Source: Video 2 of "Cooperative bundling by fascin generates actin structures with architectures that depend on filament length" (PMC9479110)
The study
The authors use purified proteins, with no cells, to test how actin filament length affects crosslinking by fascin, a protein that can bind two actin filaments at once. They prepare filaments of different lengths and image them by TIRF microscopy.

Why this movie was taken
It is the short-filament reaction; a companion movie shows long filaments. Chicken muscle actin (2 µM) was polymerized with 85 nM Cdc12p, a fission yeast formin used to make short filaments, labelled with FITC-phalloidin (marks filamentous actin), diluted, and filmed after adding 1000 nM human fascin-1. Left panel ("Original Movie"): TIRF micrographs in greyscale. Right panel ("Detected Crosslinking"): automated detection on the same field, based on fluorescence intensity; magenta marks stretches called single filaments, yellow marks stretches called bundled. One frame every 10 s, spanning 800 s; each field is 80 x 80 µm. No clock or scale bar is printed.

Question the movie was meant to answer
What happens to short actin filaments after fascin is added, how soon, and how are they arranged over time?

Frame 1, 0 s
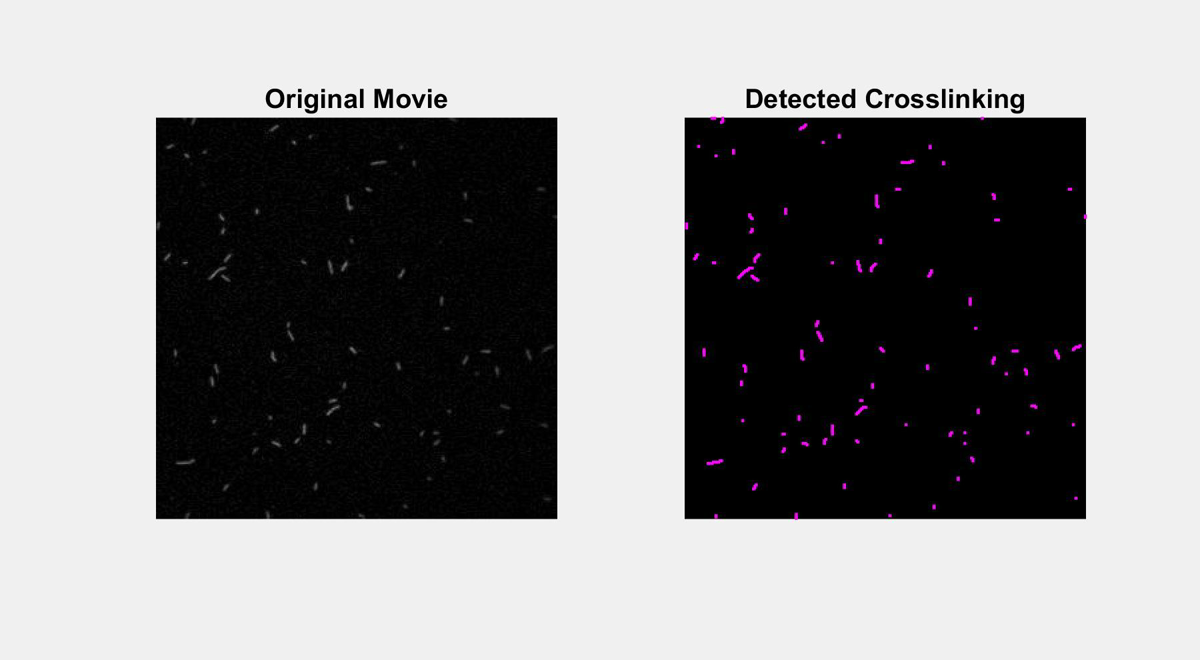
The system is a stripped-down version of the machinery that builds filopodia: actin filaments and the crosslinker fascin, with no cell around them. The formin Cdc12p nucleates many filaments and, from other work, slows barbed-end growth strongly when profilin is absent, so a fixed pool of actin is divided among many short polymers. Phalloidin both marks these filaments and stabilizes them against disassembly, so, apart from bleaching of its dye, later changes in the signal should mostly reflect filaments arriving, moving or joining rather than turning over. Fascin has at least two actin-binding surfaces and holds filaments in parallel at a precise spacing (PMC10802278). Two filaments must therefore meet and align before enough fascin links can hold them. Short filaments diffuse and rotate easily but offer less overlap per encounter, and the experiment probes how that trade-off plays out.

At this first time point the filaments are still separate. Nearly eighty are detected, sparse, mostly about 1–3 µm long and pointing in many directions. Filaments left of centre shine almost twice as brightly as those at the right edge, because the illumination is uneven, so brightness has to be compared locally. The detector calls every one single, partly because a published version of this method sets its bundle cutoff from the first frame (PMC10924227). Fascin itself is unlabelled, so its binding to individual filaments cannot be seen; only the bundling it causes will show.

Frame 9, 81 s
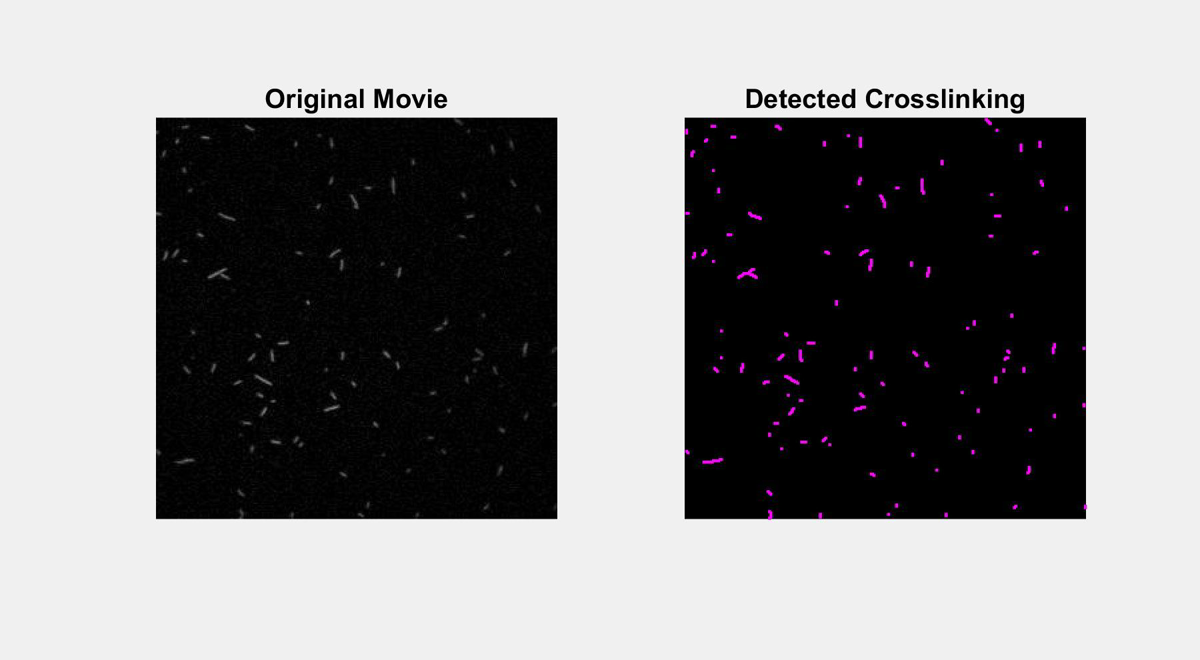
The filaments are still in the search phase: they diffuse, turn and meet, but fascin has not yet locked any into a lasting bundle. Most change position or angle between frames 10 s apart, so they are only loosely held near the surface. A few barely drift, such as a longer one near the lower left edge. Somewhat more filaments are in view by 81 s, about 98 against 77 at the start, probably because some settle from solution into the thin layer that TIRF illuminates.

Encounters alone are not enough. In the upper left, a short filament swings against a longer one at about 41 s and the two form a branched figure that is still there at 81 s, yet they meet at an angle and remain scored as single. Crossing filaments share only a point, whereas fascin probably needs a length of side-by-side overlap to place several links. One bundled speck at 10 s does not persist, so it could be a brief overlap or detector noise. Fascin may already decorate single filaments, but that would be invisible here.

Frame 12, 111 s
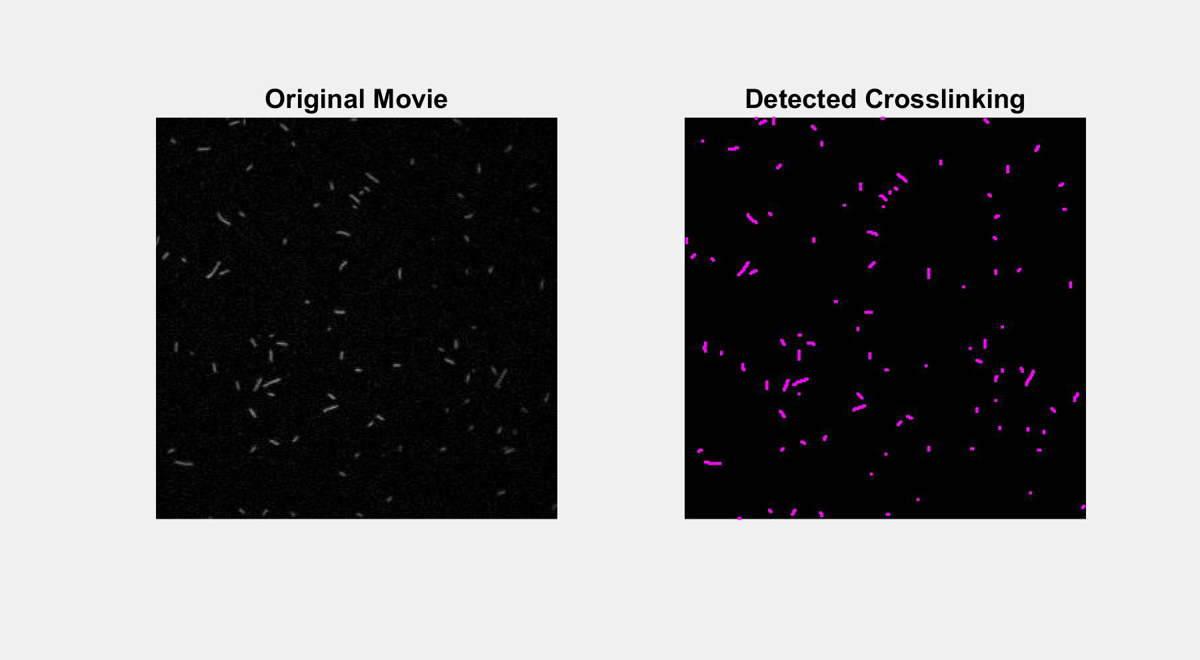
The filaments are still searching, and their contacts remain reversible: two minutes after fascin was added, no lasting bundle has formed. The clearest case is the branched figure in the upper left. It holds through 91 s, but by 101 s its members have come apart into a longer filament with a short one lying beside it, and both are still scored single at 111 s. Lower down, two filaments meet tip to tip in a bent shape at 91 s and are separate 10 s later. A bundled speck at the end of one filament in that area also lasts a single frame.

Probably few fascin links form where filaments cross or touch at their ends, so thermal motion pulls them apart before they align. Lack of encounters alone does not explain the delay. Several filaments barely move, including a neighbouring pair below centre that stays close without merging, so surface attachment may keep some from swinging into register. The number in view no longer clearly rises.

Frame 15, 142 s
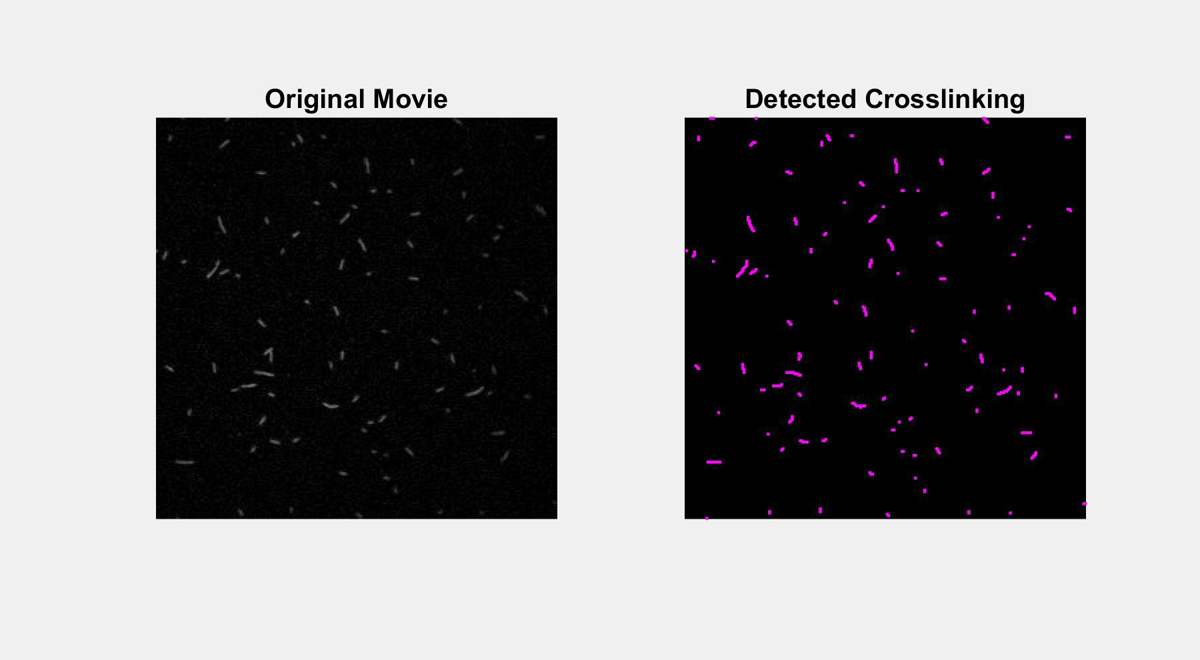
The filaments still meet and separate faster than fascin can fix them together, and by 142 s all are again scored single. In the upper left, the longer filament and its short neighbour touch end to end in a hooked shape at 122 s, are apart at 132 s and still lie side by side at 142 s, so even a partner held close by does not guarantee capture.

The most suggestive encounter is left of centre. Several short filaments gather there at 122 s, and at 132 s part of one short, brighter filament is scored as bundled, as expected if two overlapped side by side. Ten seconds later only dim single filaments remain nearby. This may be a true but weak pairing: an overlap of a micron or less probably holds few fascin links, which can all release before more bind. A chance overlap without crosslinks would look the same. Just below, two filaments meet at an angle at 132 s, and an angled contact is still present there at 142 s without becoming a bundle.

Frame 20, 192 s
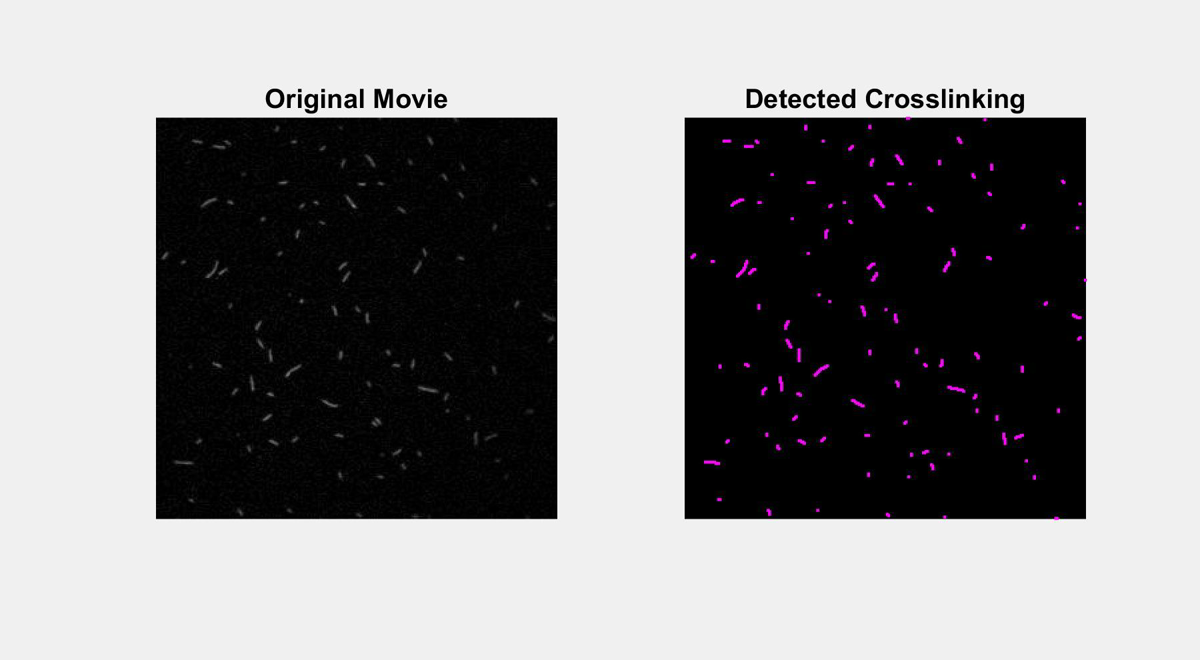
Fascin may now be holding a pair for longer than a passing contact, but the evidence is weak. Left of centre, where filaments met at an angle at 142 s, a short stretch of one filament is scored as bundled at 152, 162, 172 and 182 s, drifting only a few micrometres. Four consecutive detections make random noise less likely and could mean a small partner sharing a short overlap, held by a few fascin links. Yet the filament brightens by only about a fifth while scored bundled, and returns to its earlier brightness by 192 s, when it lies tilted nearby and is scored single. A second full-length filament would nearly double the light where the two overlap. So either a very short partner came and went, or one filament in the best-lit part of the field briefly crossed the detector's cutoff.

A second bright stretch, above centre, is scored bundled only at 182 s, between longer single shapes there at 172 and 192 s; this could be brief overlap or one filament tilting out of plane. The side-by-side neighbours in the upper left remain single, so proximity still does not ensure capture.

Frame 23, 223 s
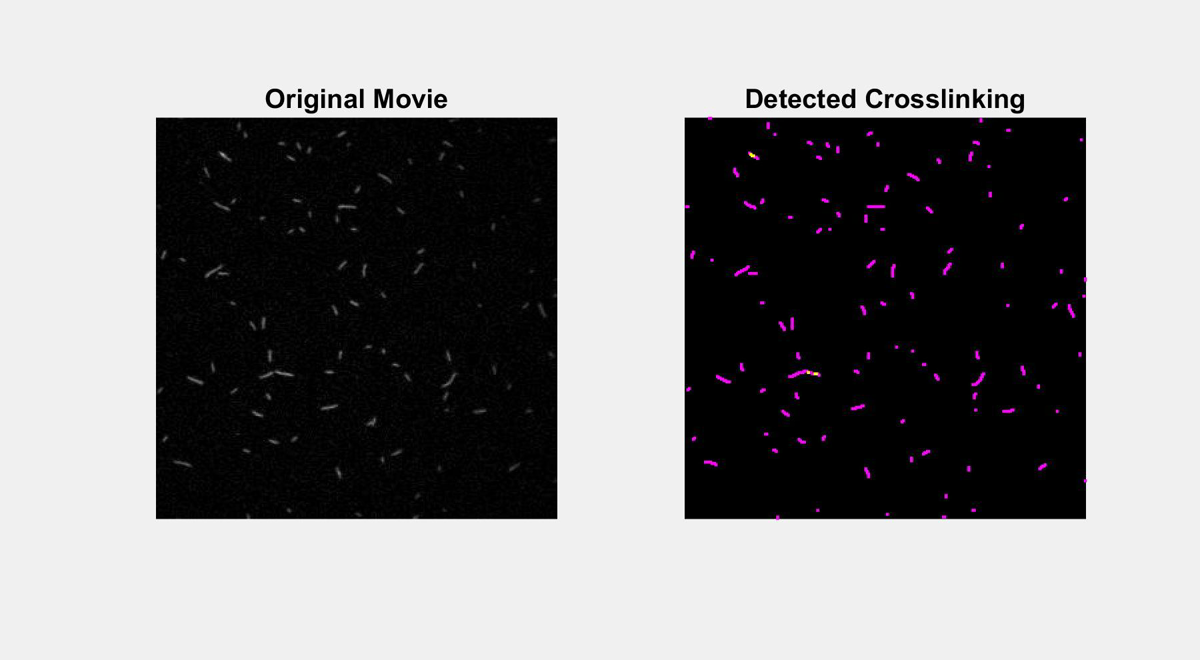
Fascin-mediated contacts may be becoming more frequent, but none has yet produced a lasting bundle. All filaments are scored single at 203 s, four small bundled stretches appear at 213 s, and only two sites are scored at 223 s.

One candidate is left of centre. A filament close to the earlier four-frame detection, scored single at 192 and 203 s, regains a bundled stretch at 213 s and keeps one at 223 s. It is again only modestly brighter than when scored single, so it could hold a very short partner or simply hover at the detection cutoff. By 223 s a shorter neighbour has met its end, making a nearly straight line about 6–7 µm long. If the tips overlap and fascin captures them, short filaments could build a longer bundle, but this may be only end contact.

A stronger candidate is in the upper left, where a short filament about 2 µm long is scored bundled at 223 s and stands out from its single neighbours. Below centre, a stationary filament scores bundled only at 213 s, so brightness or focus flicker could explain some detections. The upper-left neighbours remain single.

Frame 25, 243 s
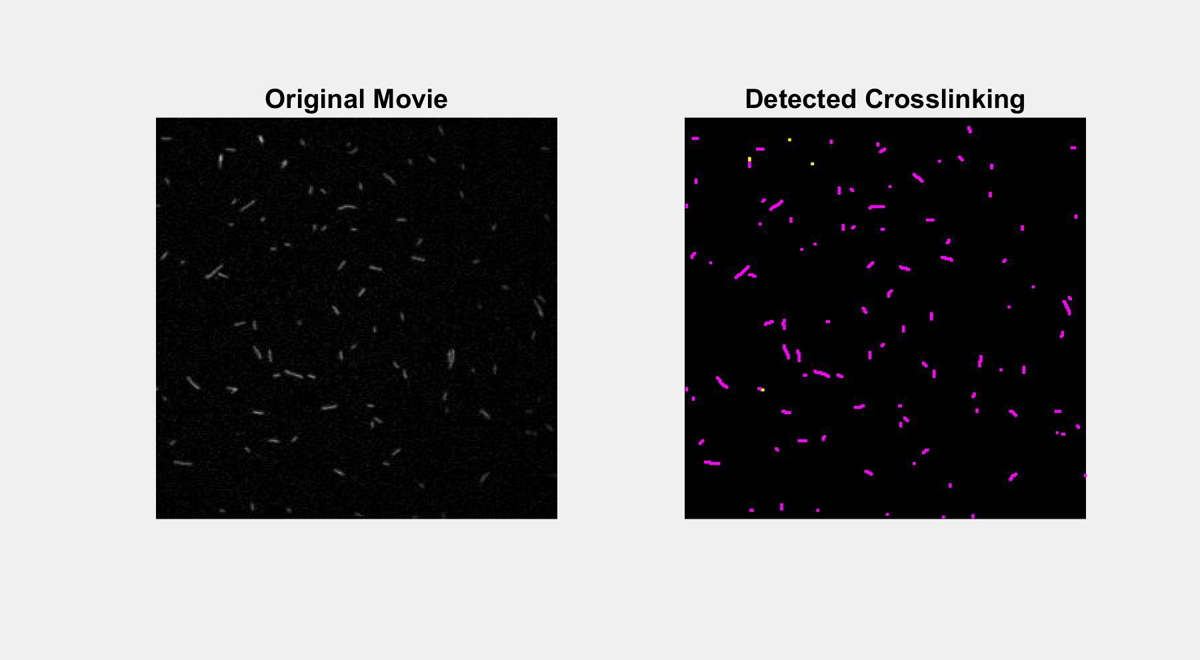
Fascin still has not produced a growing bundle, but the filaments show one loss and two promising contacts. Left of centre, the nearly straight end-to-end line comes apart by 233 s. The remaining filament keeps a bundled tip then, but is scored wholly single at 243 s, so that join was probably end contact with too little overlap for fascin to hold.

In the upper left, a short bright filament keeps a bundled stretch at 223, 233 and 243 s while it turns from slanted to upright. This fits a small crosslinked pair turning as a unit, although a hooked shape at 233 s could instead mean a partner passing by.

Right of centre, neighbouring filaments line up into one shape about 5 µm long at 233 s, then appear shorter and thicker at 243 s. They may have slid or folded side by side, the geometry fascin needs, but the detector still scores them single. The new bundled specks near the top are compact enough to be filaments tilted out of plane.

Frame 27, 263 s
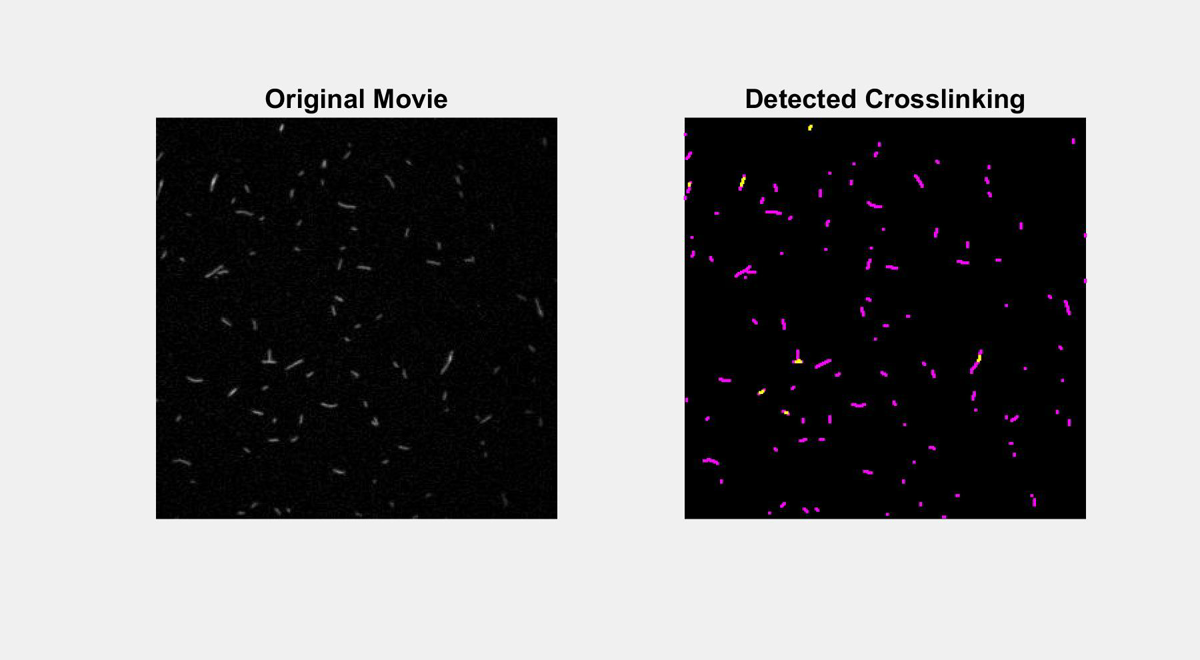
Fascin now seems to be holding a few pairs together, so the reaction may be moving from passing contacts to small, lasting bundles. The best case is the short bright filament in the upper left: it has kept a bundled stretch since 223 s, and between 243 and 263 s that stretch spreads along most of its length while it turns and drifts several micrometres. A pair that travels together is probably crosslinked along its overlap, and this weakens the passing-partner explanation.

Right of centre, the thickened shape becomes a line about 5–6 µm long, scored bundled in its middle at 253 s and nearer one end at 263 s, with single stretches beyond. This fits two staggered filaments sharing a partial overlap, which would make a bundle longer than either member. Left of centre, a smaller bundled filament also persists while turning.

Nearby, two filaments form a T by 263 s. Its bundled base could be summed light where they meet, without fascin links. The upper-left neighbours touch again but remain single, and most filaments are still unpaired.

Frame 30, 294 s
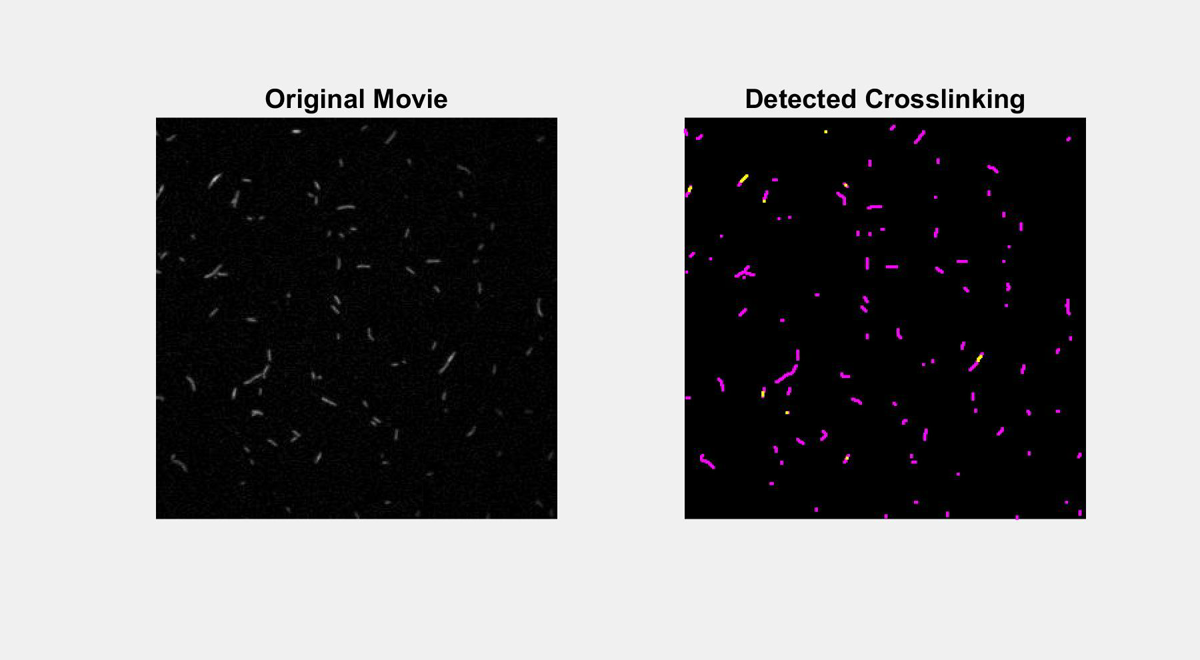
Fascin is now keeping a small set of filament pairs together, and one tip contact matures into a pair, while most contacts still fail. The upper-left pair stays bundled along most of its length through 294 s as it swings from steep to slanted, so its members turn as one unit. Just below it, a filament nearly 4 µm long meets a 1–2 µm neighbour tip to tip at 273 s, folds with it into a hook at 284 s, and by 294 s the two form one shorter, thicker object with a bundled spot. The combined fluorescence nearly equals that of the two before contact, so this is probably a joining: the end contact worked as a hinge until the filaments lay side by side and fascin could link them.

Right of centre, the bundled stretch holds near one end with a single-filament tail beyond. That fits a stable staggered overlap that has neither slipped apart nor zipped up further, perhaps because surface attachment limits sliding. The small pair left of centre also survives, and one above centre is scored bundled from 273 to 294 s. The compact object near the top also persists while drifting, which makes a real pair more plausible than a tilted filament.

The T comes apart by 273 s, so its bright base was probably only summed light. By 294 s, filaments there meet in a bent line about 8 µm long, still scored single, suggesting end contact. The upper-left neighbours separate and touch again without bundling.

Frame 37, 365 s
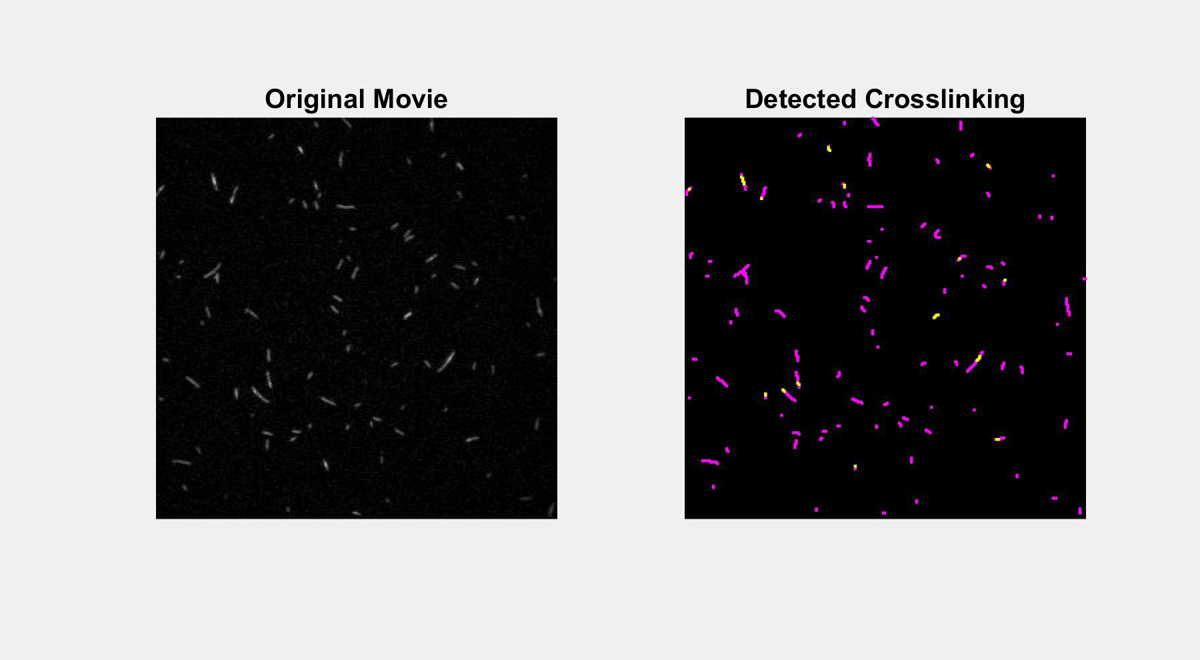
Fascin is now capturing more filaments, but as many separate small contacts rather than a few growing bundles. Bundled sites rise from about nine at 294 s to about fifteen at 365 s, though most filaments remain single. The upper-left pair stays bundled as it swings past upright to tilt the other way, and the pair that folded together just below it keeps a bundled end in nearly every frame while staying almost in place. The staggered bundle right of centre keeps its overlap and single tail. None of these clearly lengthens, so fascin appears to hold existing overlaps faster than it recruits third filaments.

Some new sites persist: one at upper right is scored from 304 s and one below it from 324 s, both nearly in place. A short, wholly bundled object right of centre at 354 and 365 s may be a fully overlapped pair.

The 8 µm bent line is apart by 304 s, supporting end contact. Its area later holds filaments with bundled ends, possibly new overlaps. The upper-left neighbours now stay joined as a branched figure toward the left side, with only a one-frame bundled spot at 354 s, so long contact at an angle still does not align its members.

